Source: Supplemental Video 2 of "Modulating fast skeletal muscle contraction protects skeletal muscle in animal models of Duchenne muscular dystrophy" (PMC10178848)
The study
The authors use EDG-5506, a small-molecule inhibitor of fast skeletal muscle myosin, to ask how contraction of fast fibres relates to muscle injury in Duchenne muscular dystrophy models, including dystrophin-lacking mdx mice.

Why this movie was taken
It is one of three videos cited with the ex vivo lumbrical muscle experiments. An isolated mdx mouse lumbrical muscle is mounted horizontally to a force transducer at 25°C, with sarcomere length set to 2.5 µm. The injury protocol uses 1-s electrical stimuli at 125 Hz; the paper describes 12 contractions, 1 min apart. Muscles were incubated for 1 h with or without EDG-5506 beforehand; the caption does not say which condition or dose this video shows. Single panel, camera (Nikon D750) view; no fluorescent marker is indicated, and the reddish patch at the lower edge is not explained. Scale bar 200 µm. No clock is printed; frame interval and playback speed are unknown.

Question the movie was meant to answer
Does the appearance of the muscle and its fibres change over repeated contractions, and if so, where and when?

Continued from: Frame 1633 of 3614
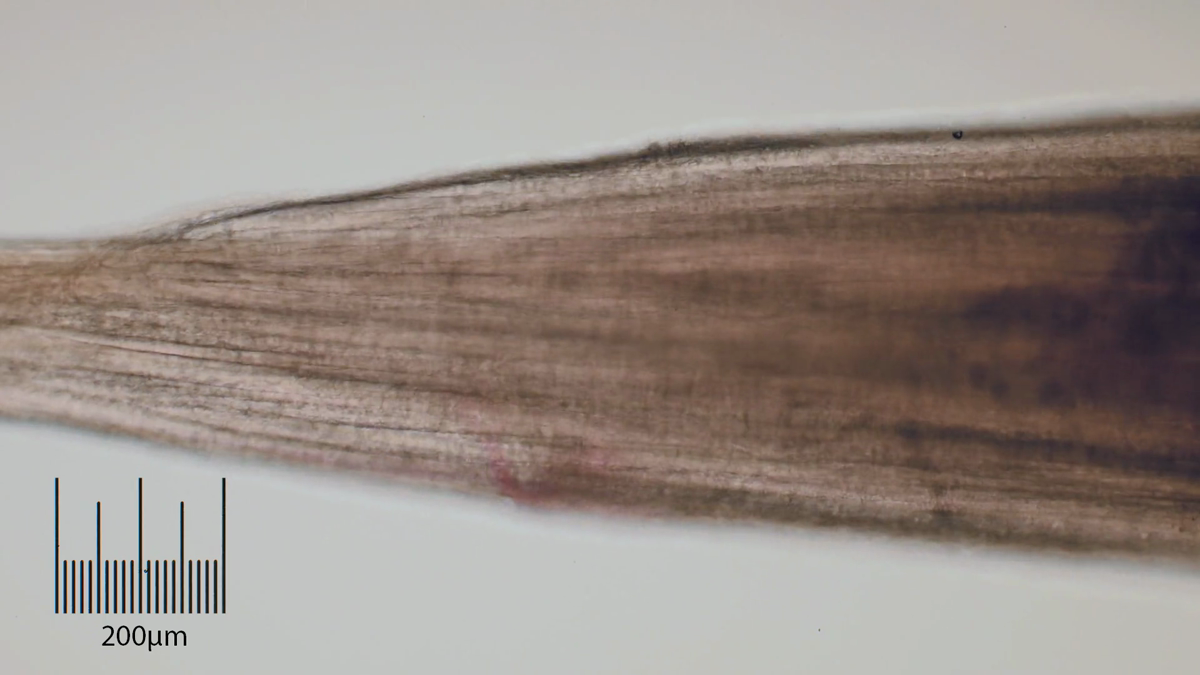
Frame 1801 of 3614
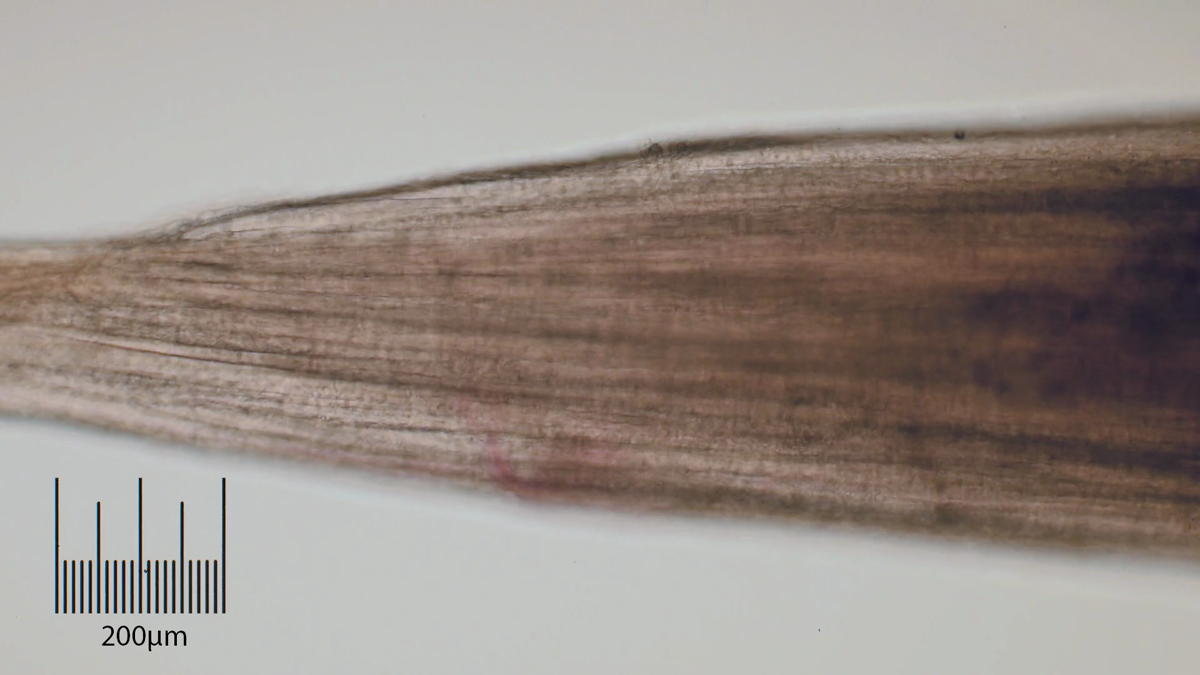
The muscle does not contract in this interval; it finishes recovering from the ninth tetanus. The lower margin creeps back about 5 µm, half of it by about frame 1660, and then holds nearly still to frame 1801, while the dark speck on the upper margin returns about 2 µm. If one rhythm interval is a minute, this takes on the order of 10 s and trails on longer, far slower than fast fibres need to pump calcium back and detach their myosin. Viscoelastic recoil of tendon, matrix and relaxed fibres probably sets the pace. Because the return is smooth, joined clips are unlikely to explain it.

The small dark spots below the opaque patch stay in place and become slightly clearer as the tissue settles. That fits fixed structures returning toward the focal plane, and nothing suggests that any of them is enlarging. Fibres still run straight and unbroken into the tendon. The next contraction is only just due, so the quiet does not break the rhythm.

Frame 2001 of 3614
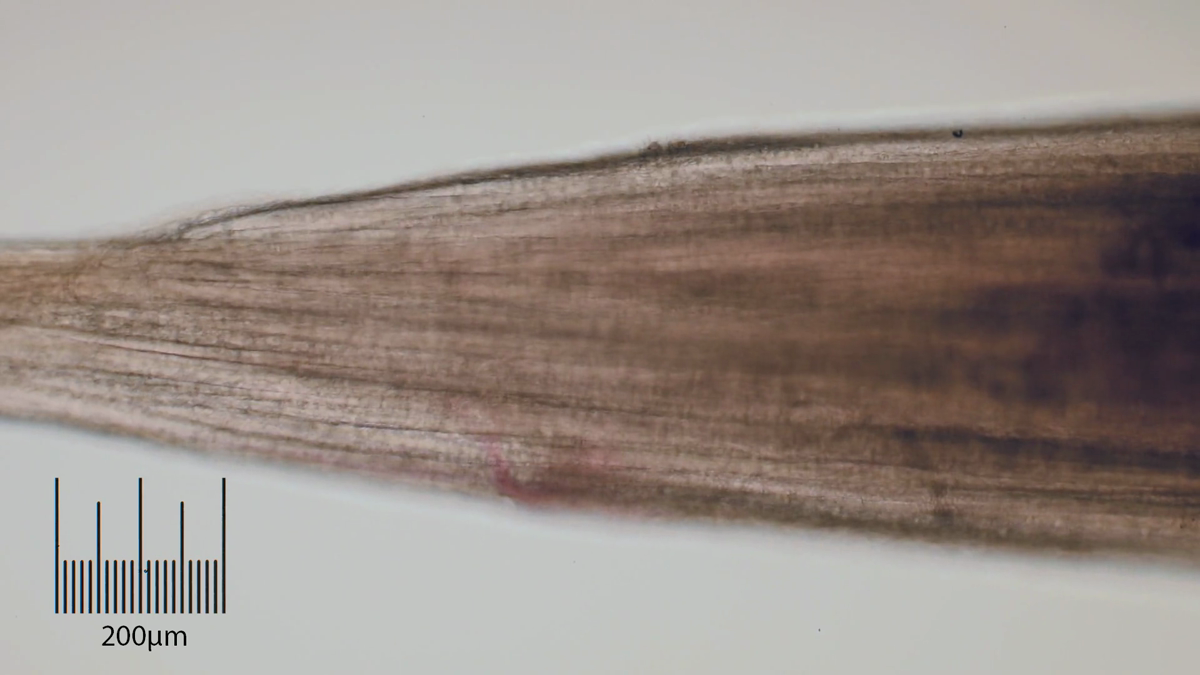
The muscle contracts twice here, at about frame 1807, caught late, and in full at frame 1982, where the belly broadens by about 24 µm (5%) and the lower margin moves out by about 28 µm. Force is still carried to the tendon through straight, unbroken fibres, and the rhythm holds.

After the tenth contraction the deep belly changes in an unusual way. By frame 1814 a dense dark mass has appeared among the small spots, and the opaque patch farther from the tendon has darkened and turned mottled. Over the following rest the mass thins, and by frame 1968 only faint spots remain there. The muscle's margins meanwhile recover as usual, so a simple change of focus explains this poorly. A group of deep fibres may have stayed shortened and dense for a while and then been drawn out again by their neighbours; a deep layer sliding through the light path could look the same.

The eleventh contraction leaves the spots blurred at frame 2001, with the lower margin still about 5 µm out. The surface shows no knot, so any local over-shortening lies deep and has so far been reversible.

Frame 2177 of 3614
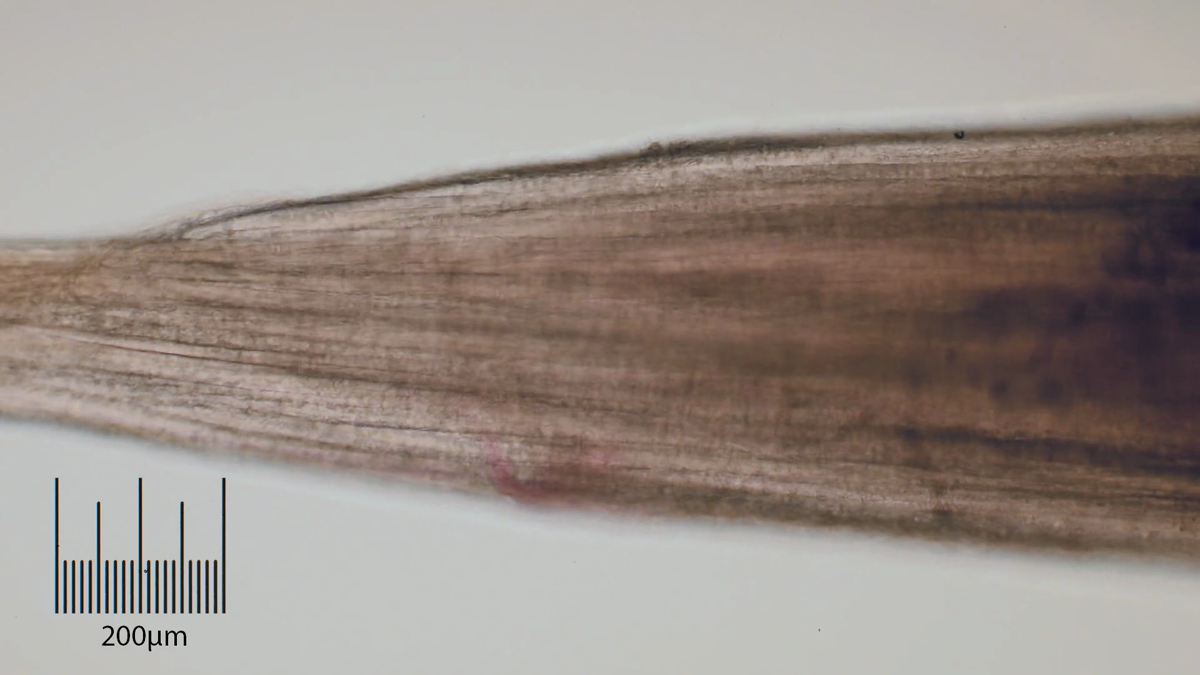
The muscle recovers from the eleventh tetanus and contracts for the twelfth time at frame 2164, in full view. The belly broadens by about 26 µm (5%) and the lower margin moves out by about 27 µm, so its contractile movement is only slightly less than at the fifth. By frame 2177 it has relaxed to within about 2 µm of its resting outline.

During the rest, the deep spots below the opaque patch change unequally: some regain contrast while one nearer the tendon fades. A single shift in focus should alter neighbours at similar depth together, so these fibres may lie at different depths, or a few may be slowly changing length. The mottled region of the patch has not spread toward the tendon.

The dark speck on the upper margin stays within about 1 µm, and the superficial fibres run unbroken into the tendon, at the peak as well as afterwards. These are the 12 contractions described for the protocol; another near frame 2345 would mean that this muscle was stimulated for longer.

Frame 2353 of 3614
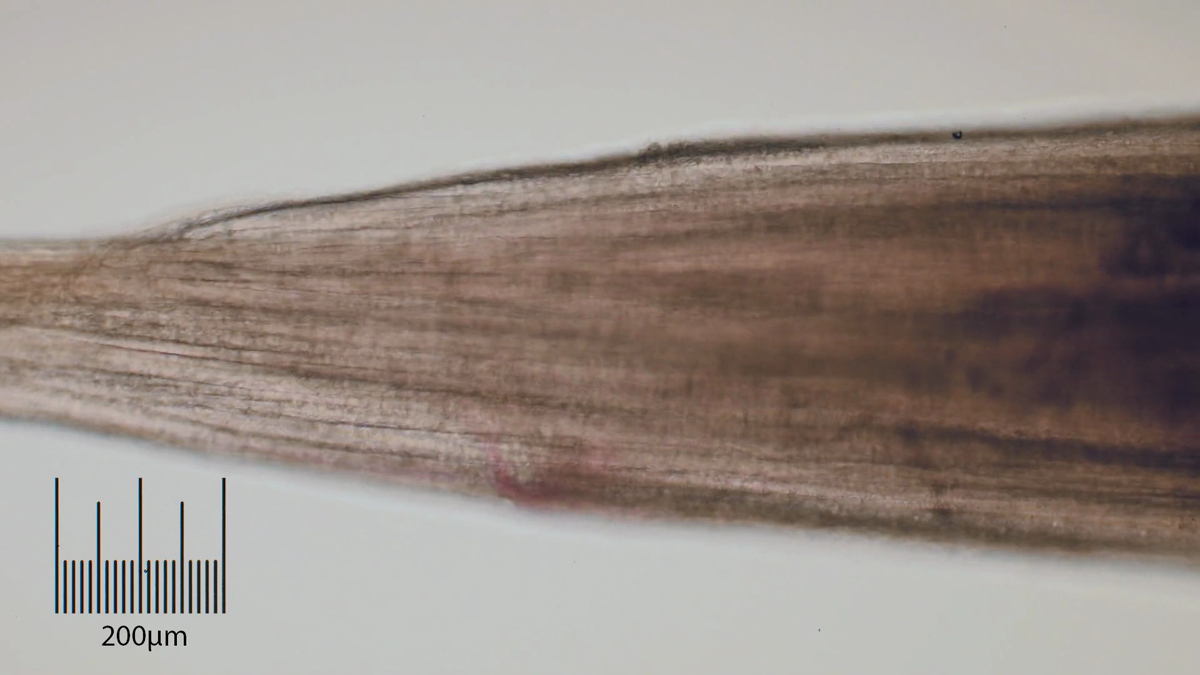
The muscle contracts for the thirteenth time at frame 2346, after resting until at least frame 2339, so this preparation received more stimuli than the 12 described. The belly broadens by about 25 µm (5%) and the lower margin moves out by about 24 µm; the frame may fall just after the peak. Unlike a cut or a refocus, the muscle visibly thickens and then slackens.

By frame 2353 the fibres have relaxed but the tissue has not settled: the lower margin is 5-6 µm out and the dark speck on the upper margin is 2-3 µm nearer the tendon. The opaque patch softens, the texture along the lower margin sharpens, and the deep spots remain visible but change relative contrast, as stacked fibres would while still displaced in depth.

The superficial fibres are straight and continuous, with no knot. Earlier offsets of this kind disappeared during rest, so resting length on the tendon side shows no cumulative change, although membrane leak or some loss of force could be hidden.

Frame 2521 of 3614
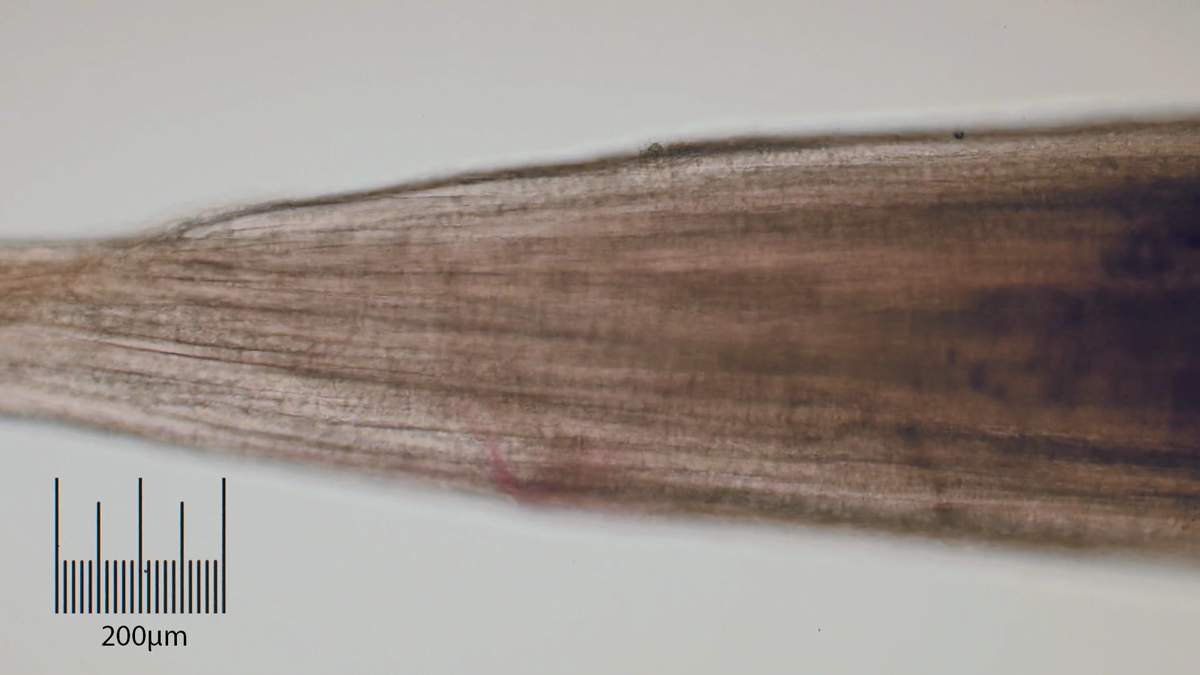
The muscle rests throughout and recovers from the thirteenth tetanus. The lower margin creeps back by 3-4 µm and the dark speck on the upper margin by about 2 µm, mostly in the first hundred frames, the usual slow elastic tail.

The deep belly keeps changing after the margins have settled. One small spot is dense from about frame 2409 to frame 2472 and then softens, the one nearer the tendon sharpens toward frame 2500, and a dark area farther from the tendon gathers by frame 2521. These changes do not keep step with one another or with the margins, so one shift of the whole muscle through focus cannot account for all of them. Deep fibres may be shortening and yielding locally at rest, as could happen if calcium stays high in part of a fibre, or stacked layers may be sliding slowly; nothing here reports calcium.

No dense knot has appeared in the superficial fibres, which continue unbroken into the tendon. The next contraction is only just due.

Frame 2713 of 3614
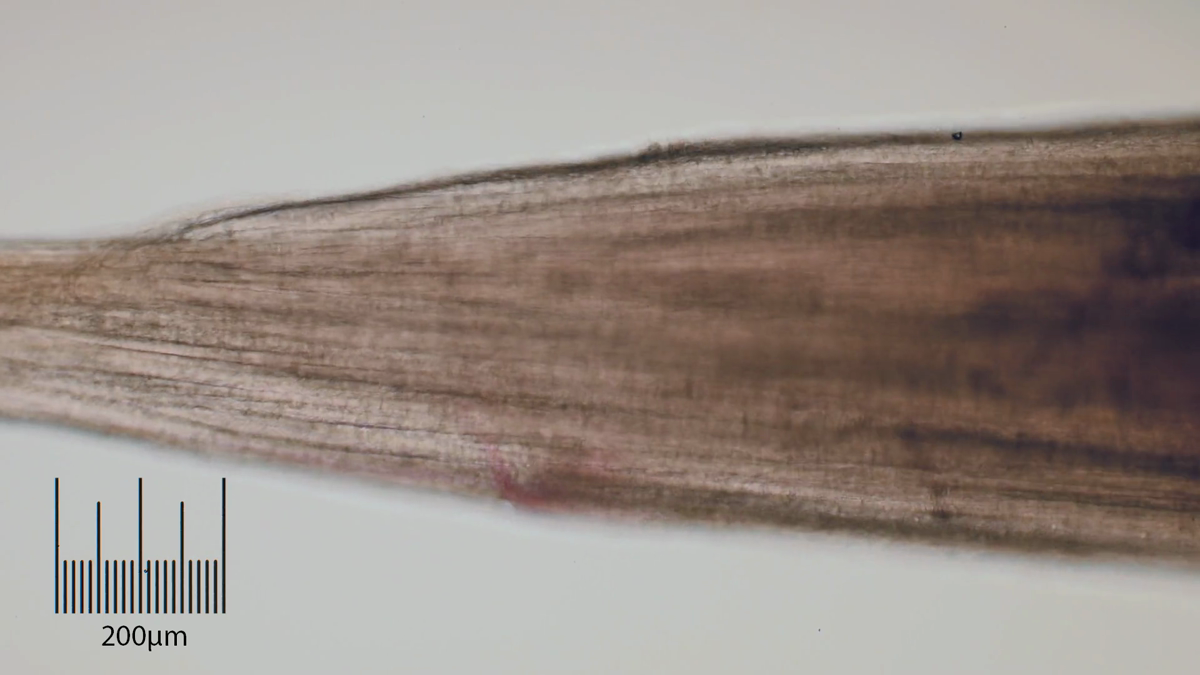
The muscle contracts twice, at about frame 2528, caught late with the lower margin about 8 µm out, and in full at frame 2703, where the belly broadens by about 24 µm (5%) and the lower margin moves out by about 24 µm. Both are on schedule, so no stimulus was missed. By frame 2713 the muscle is relaxed but still a few micrometres displaced, with the dark speck on the upper margin 2-3 µm nearer the tendon.

The fourteenth contraction disperses the dark area that had gathered farther from the tendon. Around the fifteenth, something new appears in the deep belly: a dark, roughly fibre-sized spot where nothing comparable stood at frame 2682. It is hinted at from frame 2689, when the resting muscle shifts by about 1 µm, and is plain by frame 2710.

A short stretch of deep fibre may have over-shortened and grown dense, which in dystrophin-lacking fibres could follow local calcium entry. A structure newly brought into view could look similar, and whether it lasts will help to decide. The superficial fibres remain unbroken and free of knots.

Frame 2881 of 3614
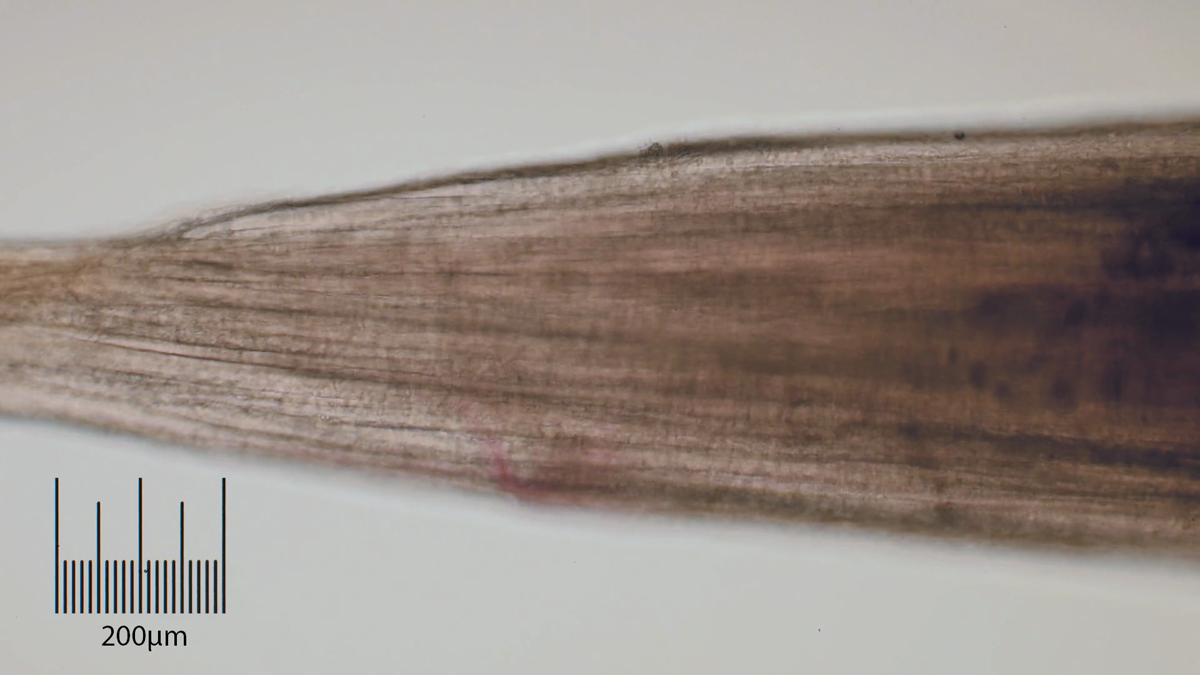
The muscle rests and recovers from the fifteenth tetanus. The lower margin returns by 5-6 µm, smoothly at first, with a small quicker step of about 1.5 µm near frames 2759-2773, and the dark speck on the upper margin moves back by 2-3 µm. If one rhythm interval is the described minute, the return takes tens of seconds, so relaxed fibres and connective tissue are probably creeping back elastically. The small step may be a fibre bundle slipping or yielding, or a touch of the mount.

The older deep spots regain contrast in their previous places. The spot that appeared with the fifteenth contraction becomes sharper by about frame 2745 and stays dense to frame 2881, although the margins are back where they were before it formed. Its persistence at a recovered position makes passing focus a weaker explanation and local hypercontraction of one or a few deep fibres more likely, without proving it.

It does not spread toward the tendon. Superficial fibres still run unbroken, and the next contraction is only just due.

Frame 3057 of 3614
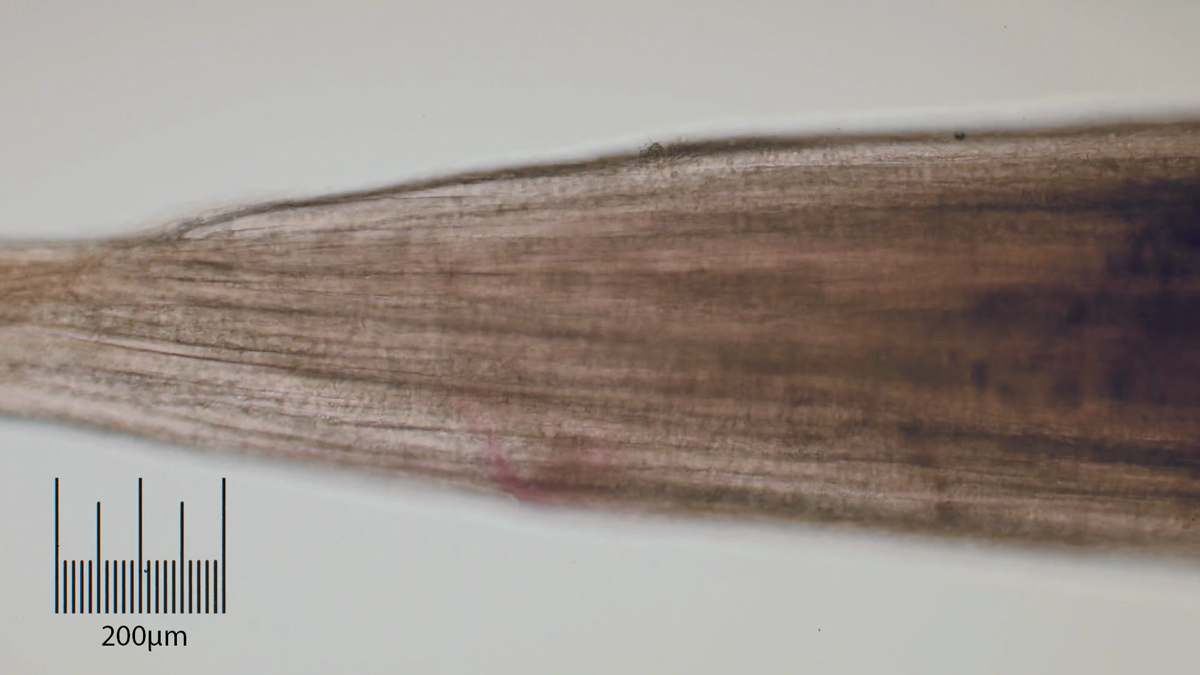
The muscle contracts for the sixteenth time at frame 2885 and has relaxed by frame 2892. The belly broadens by about 24 µm (5%) and the lower margin moves out by about 26 µm. During the following rest the lower margin creeps back by about 5 µm to its earlier line, so the elastic recovery is a consistent response and not peculiar to some contractions.

The dense deep spot that formed at the fifteenth contraction is still there afterwards, equally dark to frame 3057. A stretch of fibre that stays dense through another tetanus and rest behaves like a local contracture, though its depth keeps the reading uncertain. The smallest spot, nearest the tendon, grows fainter instead, and the bands below the spots sharpen, so some deep layers have still shifted relative to one another.

The dark speck on the upper margin ends within about 1 µm of its earlier place, so there is no measurable change in length at this end. Fibres on the surface remain straight and unbroken, and the opaque patch has not advanced toward the tendon.

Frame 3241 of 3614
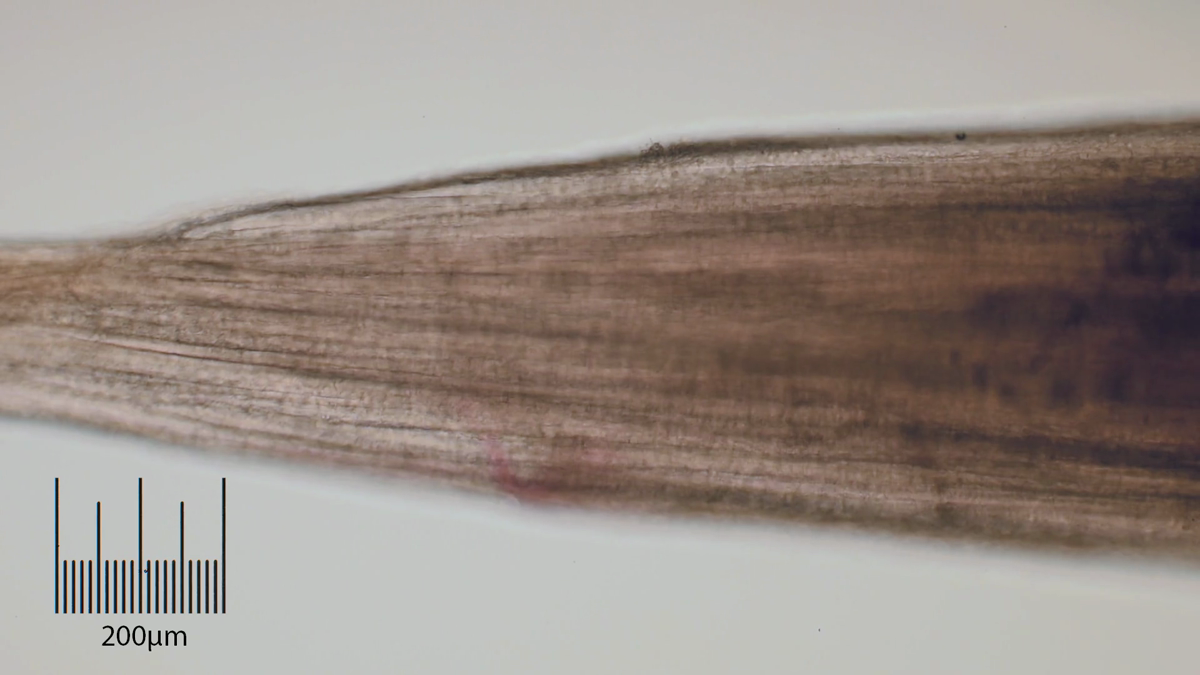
The muscle contracts for the seventeenth time at about frame 3067, caught late with the lower margin about 10 µm out, and relaxes by frame 3074. It then resettles slowly. The lower margin creeps back by several micrometres up to frame 3221 and makes a final small step of about 1 µm by frame 3228, after which it is again at its earlier line. Elastic recoil of relaxed fibres and matrix would give the slow part; the late step may be a bundle slipping, or a slight movement of the mount.

The dense deep spot that formed at the fifteenth contraction persists with almost unchanged contrast, while the smaller neighbours vary: some blur just after the tetanus, and the smallest clears again near frame 3228. One lasting spot among changing ones is easier to explain by a local contracture in a deep fibre than by focus, but the fibre itself cannot be traced.

The dark speck on the upper margin ends only about 1 µm farther from the tendon. The superficial fibres run unbroken and the patch has not advanced, so visible injury is not spreading at this end.

